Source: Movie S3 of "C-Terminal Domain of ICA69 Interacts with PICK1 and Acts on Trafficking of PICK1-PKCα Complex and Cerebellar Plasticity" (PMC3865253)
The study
The authors study how ICA69, and pieces of its C-terminal domain (ICAC), relate to PICK1, a PKC-binding protein important for synaptic plasticity. They use cultured HEK293T cells for protein assays and live imaging, and mouse cerebellar slices for electrophysiology.

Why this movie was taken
It belongs to a set in which different ICA69 fragments are expressed together with PICK1 and PKCα, and the cells are treated with 2 µM TPA, a drug that activates PKC. Here the fragment is ICAC84-224 (residues 84-224 of ICAC). HEK293T cells were co-transfected with GFP-ICAC84-224, mCherry-PKCα and CFP-PICK1. The frames are a colour merge; green is presumably GFP, red mCherry and blue CFP (the colour key is not stated). Expression may differ between cells. Time-lapse confocal imaging, about 4 µm optical slice, 37°C, one frame every 3 min, clock printed from 0 to 24 min (0 is presumably the start of TPA, not stated exactly). Single panel. Scale bar 10 µm.

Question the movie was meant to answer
Where in the cell is each of the three tagged proteins during TPA treatment, and does the distribution of any of them change over time?

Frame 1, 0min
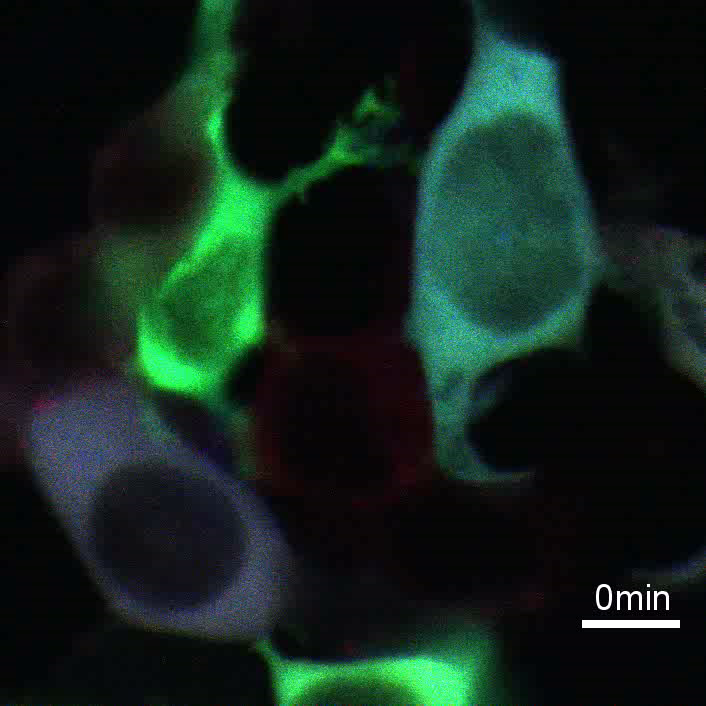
These HEK293T cells borrow part of a synaptic signalling system. PKCα normally rests in the cytosol; in other cells, diacylglycerol, or TPA acting in its place, binds its C1 domains and holds it at the plasma membrane. PICK1 binds the PKCα tail through its PDZ domain and membranes through its BAR domain, so it can bring the kinase to targets such as AMPA receptors. ICA69 pairs with PICK1 through its own BAR domain and also carries the C-terminal ICAC domain (PMC3635858). The experiment asks whether the 84-224 piece of ICAC, PICK1 and PKCα relocate, together or separately, once TPA activates PKC.

At clock 0 the system looks unactivated. The GFP fragment fills the cytoplasm and thin processes, with a weaker signal inside nuclei; it is probably small enough to enter by diffusion. Two cells clearly carry all three proteins. In the larger one, strong GFP and CFP mask a cytoplasmic mCherry signal almost as strong as that of the paler three-protein cell. In both, PKCα, PICK1 and fragment are smooth through the cytoplasm and weaker in the nucleus, apart from a small CFP spot in the nucleus of the larger, mixed GFP/CFP cell. A neighbour with faint PKCα alone is also cytoplasmic. No cell shows a continuous PKCα rim. Expression is very uneven, so strong GFP can hide mCherry in the merge.

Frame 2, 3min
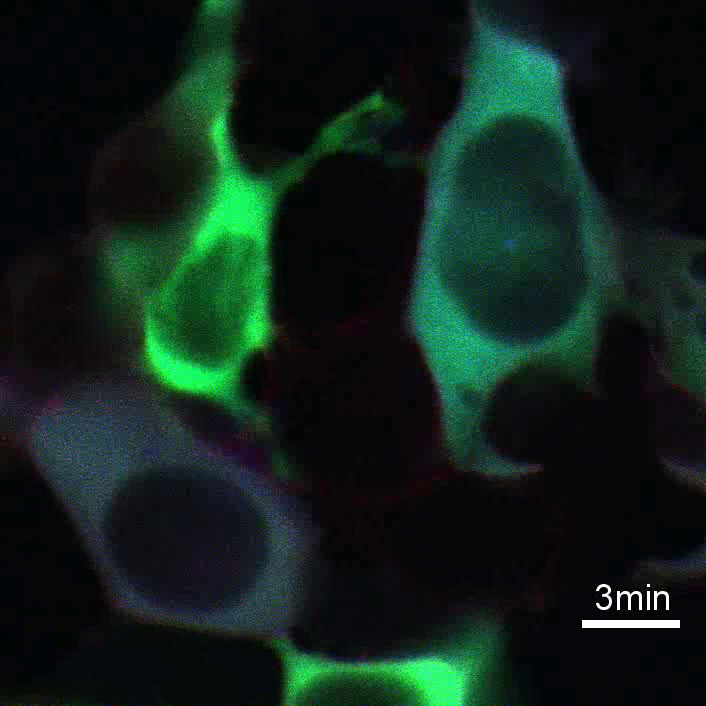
PKCα is leaving the cytosol for the plasma membrane, as expected when TPA occupies its C1 domains. In the central cell with faint PKCα alone, roughly two thirds of the cytoplasmic mCherry has gone within one 3-min interval. The mixed GFP/CFP cell, where mCherry had been masked, loses about half of it while its GFP falls by only about a tenth, and a thin mCherry line now follows its edge toward the central cells. The three-protein cell loses about a third, with at most faint traces along its edge, so its kinase is only starting to move or is moving more slowly. Bleaching or a focus shift could dim the cytoplasm, but would not turn an even signal into one that is strongest at the border.

The fragment and PICK1 do not visibly follow: both remain diffuse in the cytoplasm, without a comparable rim or new clusters. Most PICK1 therefore does not travel with the kinase at this stage, though a small membrane pool could be hidden.

Nuclei look darker, and that of the mixed GFP/CFP cell is larger in outline. GFP, CFP and mCherry all drop there together while the whole field shifts, so a change of focal plane is likelier than nuclear export of one protein.

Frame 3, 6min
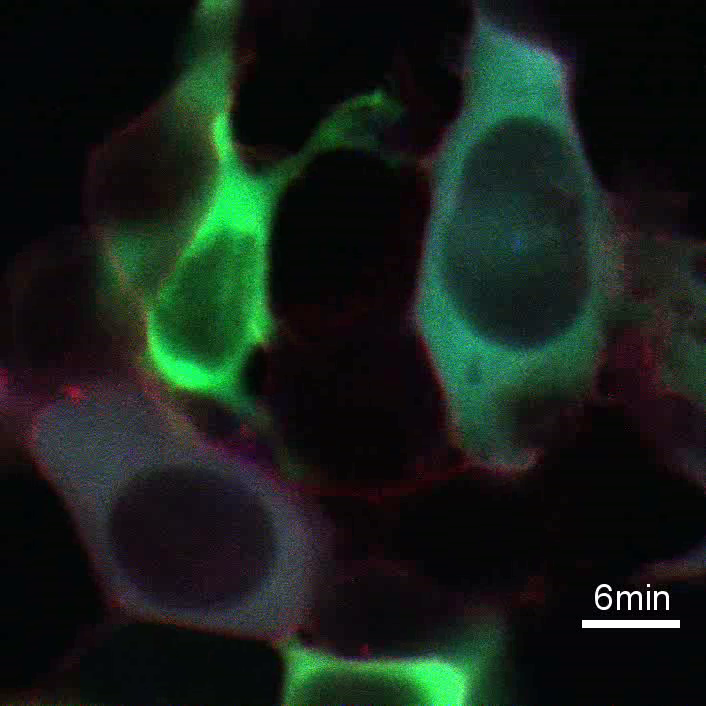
PKCα goes on building up at the plasma membrane, which strengthens the translocation reading. The traces of 3 min are now clear mCherry lines along many cell borders, including free edges and contacts of both cells that carry all three proteins, with a few brighter spots at contacts. In the mixed GFP/CFP cell the edge toward the central cells is now clearly brighter in mCherry than the cytoplasm inside it. TPA is broken down far more slowly than diacylglycerol, so it probably keeps the kinase's C1 domains engaged. PKCα also lines the cell just outside the strongly GFP-positive one, although where cells touch, the line could belong to either neighbour.

The fragment and PICK1 still fill the cytoplasm, with no matching rim or new clusters. Most of the PICK1 pool is therefore not following PKCα; whether the fragment prevents this cannot be judged from these cells alone.

The mixed GFP/CFP cell now fills part of the dark notch at its base, continuing a thin filling that began at 3 min. Cytoplasm is either spreading there or coming into the focal plane.

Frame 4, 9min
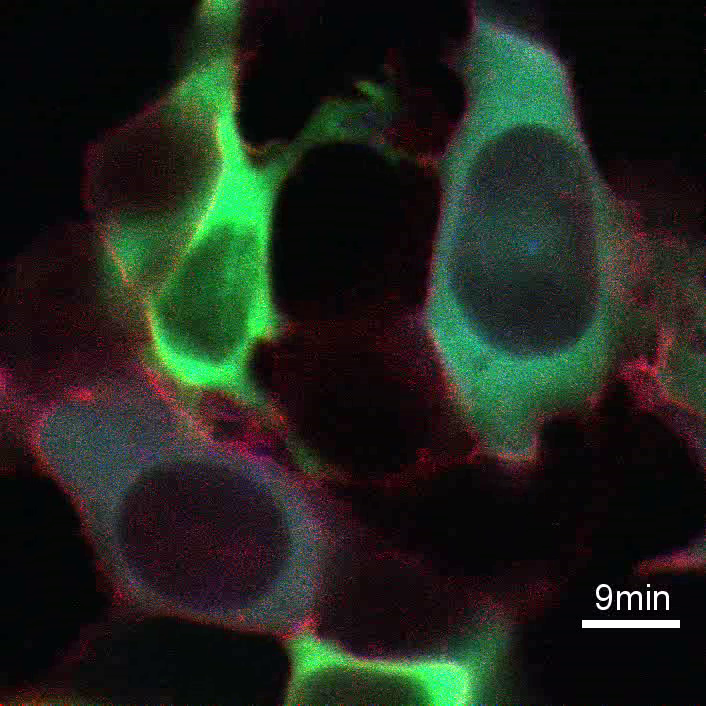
PKCα now lines most cell borders, so the kinase stays at the plasma membrane with TPA still present, and possibly continues to accumulate there. The three-protein cell has a more continuous mCherry edge, now brighter than its interior even along the free side, with some mCherry left in the cytoplasm. A thin mCherry edge also runs along the strongly GFP-positive cell where it faces the unlabelled cell, so that cell carries PKCα too. mCherry signal and noise have also risen in nuclei and in the faint central cell, so part of the brightening is probably a detection change; the border-to-cytoplasm contrast is the safer evidence.

The fragment and PICK1 stay diffuse up to the cell edge, without a matching rim or new clusters. The mixed-signal line where the strongly GFP-positive cell meets its neighbour probably reflects PKCα beside a fragment-filled cytoplasm, not fragment recruitment. Most PICK1 is still not following its kinase partner, though a small membrane pool could escape detection.

Cytoplasm with fragment and PICK1 now fills most of the old notch at the base of the mixed GFP/CFP cell, leaving a smaller, shallower bay to one side. The filling of 3 to 6 min has therefore advanced rather than reversed, either by spreading or by a further shift of focal plane.

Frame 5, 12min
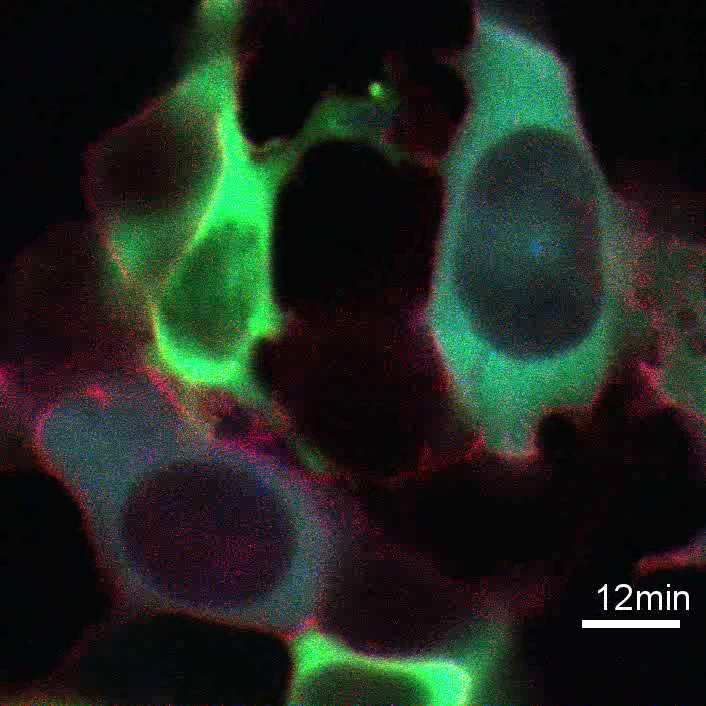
PKCα appears to have reached a near-steady state at the plasma membrane: the border pattern of 9 min persists and changes much less than in the first two intervals. This fits slow-turnover TPA keeping the C1 domains occupied after most of the mobile kinase has moved. At the base of the mixed GFP/CFP cell, mCherry follows the notched edge more completely, so PKCα lines the free membrane there as well as cell contacts. The mCherry-rich contact beside this cell has become smaller, probably through edge movement or a focus shift rather than kinase release.

The fragment and PICK1 remain diffuse right up to that PKCα-lined edge, without a rim of their own, so the kinase's separation from most of the PICK1 pool is lasting. One compact GFP spot has formed where a thin, irregular process lay; it is probably the process rounding up, as no similar clusters appear inside the cell bodies.

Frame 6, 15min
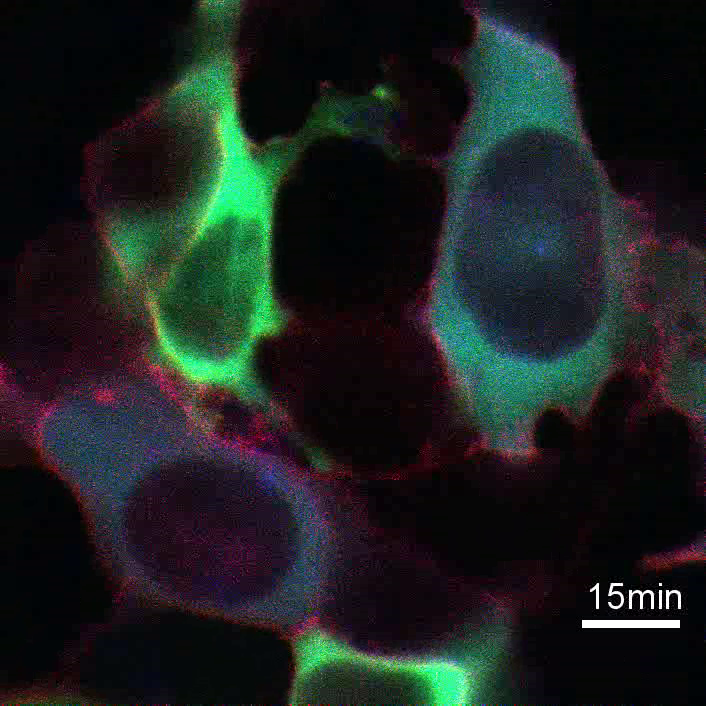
PKCα holds its place at the plasma membrane: mCherry still lines the same contacts and free edges, with no new accumulation, so the steady state of 12 min continues with TPA present. Small breaks and brighter patches along the borders are within frame-to-frame variation and do not show that kinase is being released.

The fragment stays diffuse in the cytoplasm, and so does nearly all PICK1. A small CFP-rich spot has appeared in the three-protein cell, in the cytoplasm against the nucleus, where none stood out at 12 min. PICK1 may be gathering there on an internal membrane, but one noisy frame cannot establish it. The mixed GFP/CFP cell shows some CFP with mCherry along its upper free edge. The excess over the nearby cytoplasm is only about a tenth, it has been there since mCherry first marked this edge, and borders with little GFP carry a similar tint, so signal spill-over explains it at least as well as a PICK1 pool beside PKCα.

Both cells carrying fragment and PICK1 now look richer in CFP relative to GFP, which is probably GFP bleaching or a detection change, since new PICK1 synthesis would be slow over 3 min.

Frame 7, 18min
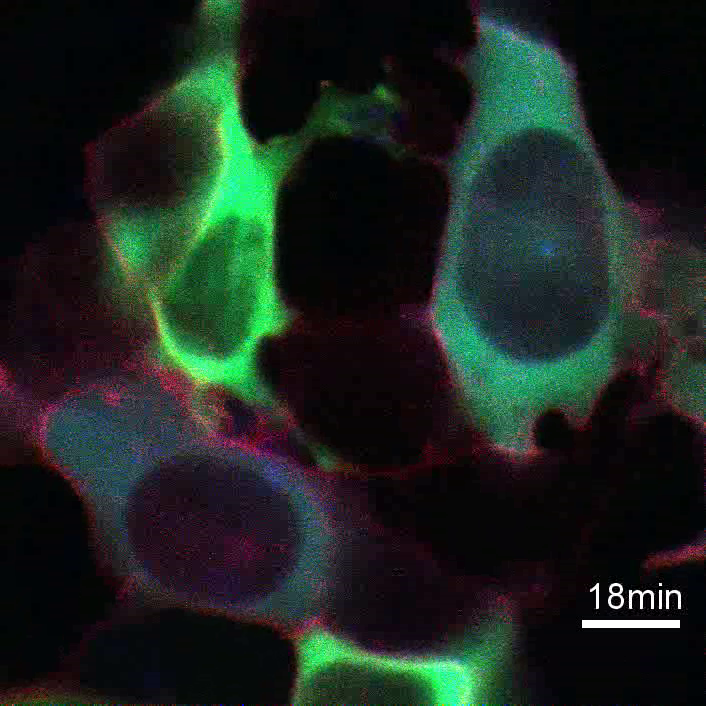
PKCα remains at the plasma membrane, so its TPA-driven relocation looks sustained: mCherry still outlines the same contacts and free edges at 18 min, with no clear further gain and no refilling of the cytoplasm. Slightly weaker stretches, such as along the strongly GFP-positive cell, are no larger than earlier frame-to-frame variation.

The fragment and most PICK1 stay diffuse in the cytoplasm. The CFP-rich spot against the nucleus of the three-protein cell is present again, close to where it was at 15 min, which makes a local PICK1 cluster more likely than noise; the nuclear CFP spot of the mixed GFP/CFP cell also persists. The faint CFP tint with mCherry along the upper free edge of that cell is unchanged. A tint that neither grows nor spreads does not add to the case for PICK1 moving to the membrane with PKCα.

Both cells carrying fragment and PICK1 have regained GFP relative to CFP, and GFP has risen in the nuclei of GFP-positive cells too. This reversal argues against GFP bleaching, my suggestion at 15 min; a detection or focus fluctuation is more likely than fragment moving into nuclei.

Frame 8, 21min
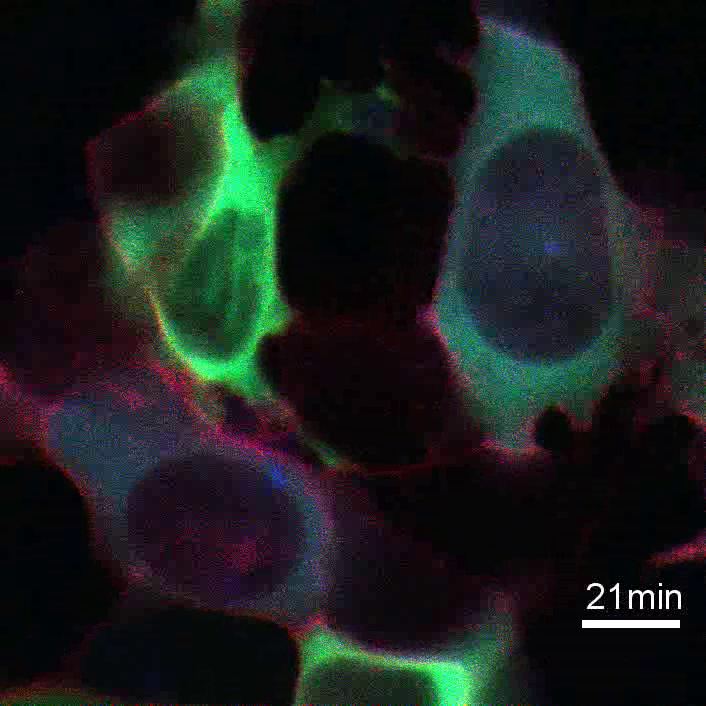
PKCα still holds at the plasma membrane with TPA present: mCherry lines the same contacts and free edges, and no cytoplasm refills, so the plateau continues. Where the mixed GFP/CFP cell meets the two central cells, mCherry and CFP appear together in a somewhat more compact patch. It is no brighter than at 15 min, and mCherry spill-over added to the thin edge of a PICK1-filled cell could give the same mix, so it is weak evidence for PICK1 beside PKCα.

Most PICK1 and the fragment remain diffuse. The small CFP-rich spot against the nucleus of the three-protein cell, seen at 15 and 18 min, is now larger and stands out more sharply, to about 1.5 µm across. Its persistence and growth suggest that PICK1 is clustering locally, perhaps on an internal membrane, without clear mCherry or GFP to match. It lies away from the PKCα-lined border, so it is not the kinase carrying PICK1 to the plasma membrane.

GFP has fallen again relative to CFP in both cells carrying fragment and PICK1, supporting a detection or focus fluctuation rather than fragment loss.

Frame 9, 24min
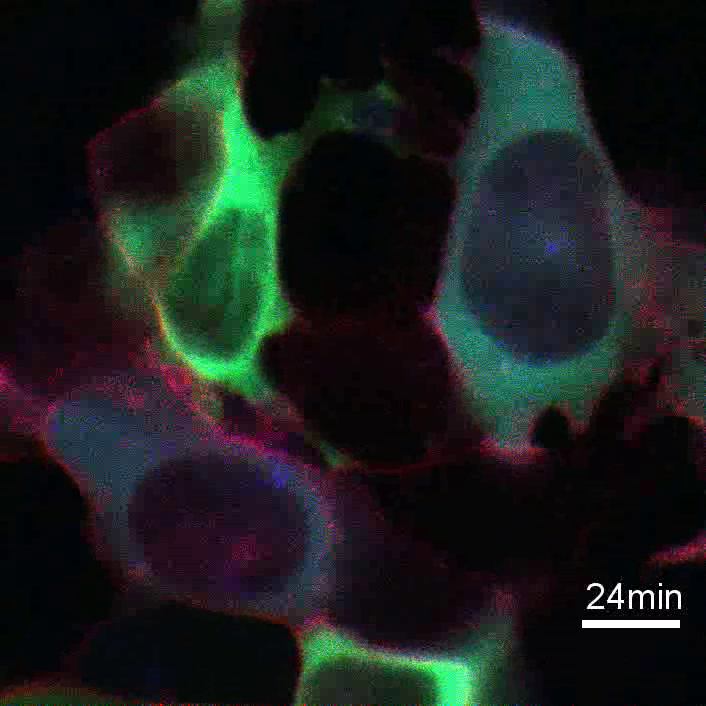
PKCα stays at the plasma membrane to the end of the recording: mCherry lines the same contacts and free edges and the cytoplasm does not refill, so the plateau has lasted at least 12 min with no sign of release. TPA's persistence probably explains this. Along the strongly GFP-positive cell the mixed-signal border is unchanged within earlier variation.

The fragment and most PICK1 still fill the cytoplasm. The CFP-rich spot against the nucleus of the three-protein cell is still there, about as bright and large as at 21 min, so a local PICK1 cluster on an internal membrane remains the best guess, again without matching mCherry. The CFP spot within the nuclear area of the mixed GFP/CFP cell is also sharp; because it was present at clock 0, it is not a response that developed during the recording, and its nature is unclear.

The mCherry-and-CFP patch at that cell's contact with the central cells has shrunk a little. No edge shows PICK1 or fragment clearly concentrated over the cytoplasm in the way PKCα is, so a PICK1 pool beside PKCα is possible but unproven.

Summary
These HEK293T cells show a lipid-controlled kinase separating from most of its binding partner. PKCα waits in the cytosol; as known from other cells, TPA mimics diacylglycerol, occupies the C1 domains and anchors the kinase at the plasma membrane. PICK1 can bind PKCα and membranes, and ICA69 partners with PICK1, so either could have followed. At 0 min all three proteins are essentially diffuse. By 3 min PKCα has left most of the cytoplasm of the central PKCα-only cell and about half of it has gone from the mixed GFP/CFP cell, which also carries PKCα; by 6 min it lines many borders, including those of both three-protein cells. The rims strengthen by 9 min, partly through a detection change, and hold to 24 min, probably because TPA is broken down slowly. The central cell has no detectable fragment or PICK1, so the move probably does not need them. The fragment and most PICK1 stay diffuse throughout, apart from one perinuclear CFP spot that forms at about 15 min and one nuclear CFP spot present from the start.

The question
The movie answers the question well for PKCα: cytosolic at 0 min, moving to the plasma membrane at 3–6 min, and still there at 24 min. GFP-ICAC84-224 stays diffuse in the cytoplasm, with weaker nuclear signal and no rim. PICK1 is also mainly cytoplasmic. A faint CFP tint lies along PKCα-lined edges, but it is only about a tenth above the cytoplasm, dates from 3 min and can be explained by spill-over, so a small membrane pool is possible but unproven.

Companion movies help. Without any ICA69 piece, GFP-PICK1 gathers with PKCα at a cell contact, both roughly doubling relative to nearby cytoplasm between 0 and 24 min. At a contact between fragment-expressing cells here, PKCα nearly doubles while CFP and GFP rise only slightly. With full-length ICA69, PICK1 also shows no clear rim, but it sits with ICA69 in bright clusters that the fragment does not produce. This fits the fragment holding PICK1 back from the membrane without clustering it. It is a comparison of a few cells with uneven expression and different tags, so it does not prove the cause.

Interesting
A CFP-rich spot forms against the nucleus of the three-protein cell by 15 min and grows by 21 min. PICK1 may gather on an internal membrane; in beta cells PICK1 and ICA69 sit near the trans-Golgi (PMC3635858). I am fairly sure it persists, unsure what it is. A Golgi marker, with vehicle-treated cells, would test this.

A small CFP spot lies within the nuclear area of the mixed GFP/CFP cell from 0 to 24 min, roughly keeping its position, so it is not something TPA brought about during the recording. It may be a nuclear site or membrane folded over the nucleus; z-stacks with a nuclear-envelope marker would help.

An mCherry patch grows in one part of the three-protein cell's nucleus, faint from 6 min and about twice the surrounding nuclear signal by 21 min. Detector noise alone would not keep one place, but membrane above or below the nucleus in a 4 µm slice could do it, as could PKCα at a nuclear site. Confidence is low; z-stacks or nuclear fractionation would separate these.

Nuclear GFP falls relative to cytoplasm in the mixed GFP/CFP cell between 0 and 3 min, then largely recovers by 24 min. CFP falls with it and the nuclear outline enlarges at the same step, so a focus shift is the likely cause rather than export of the fragment.

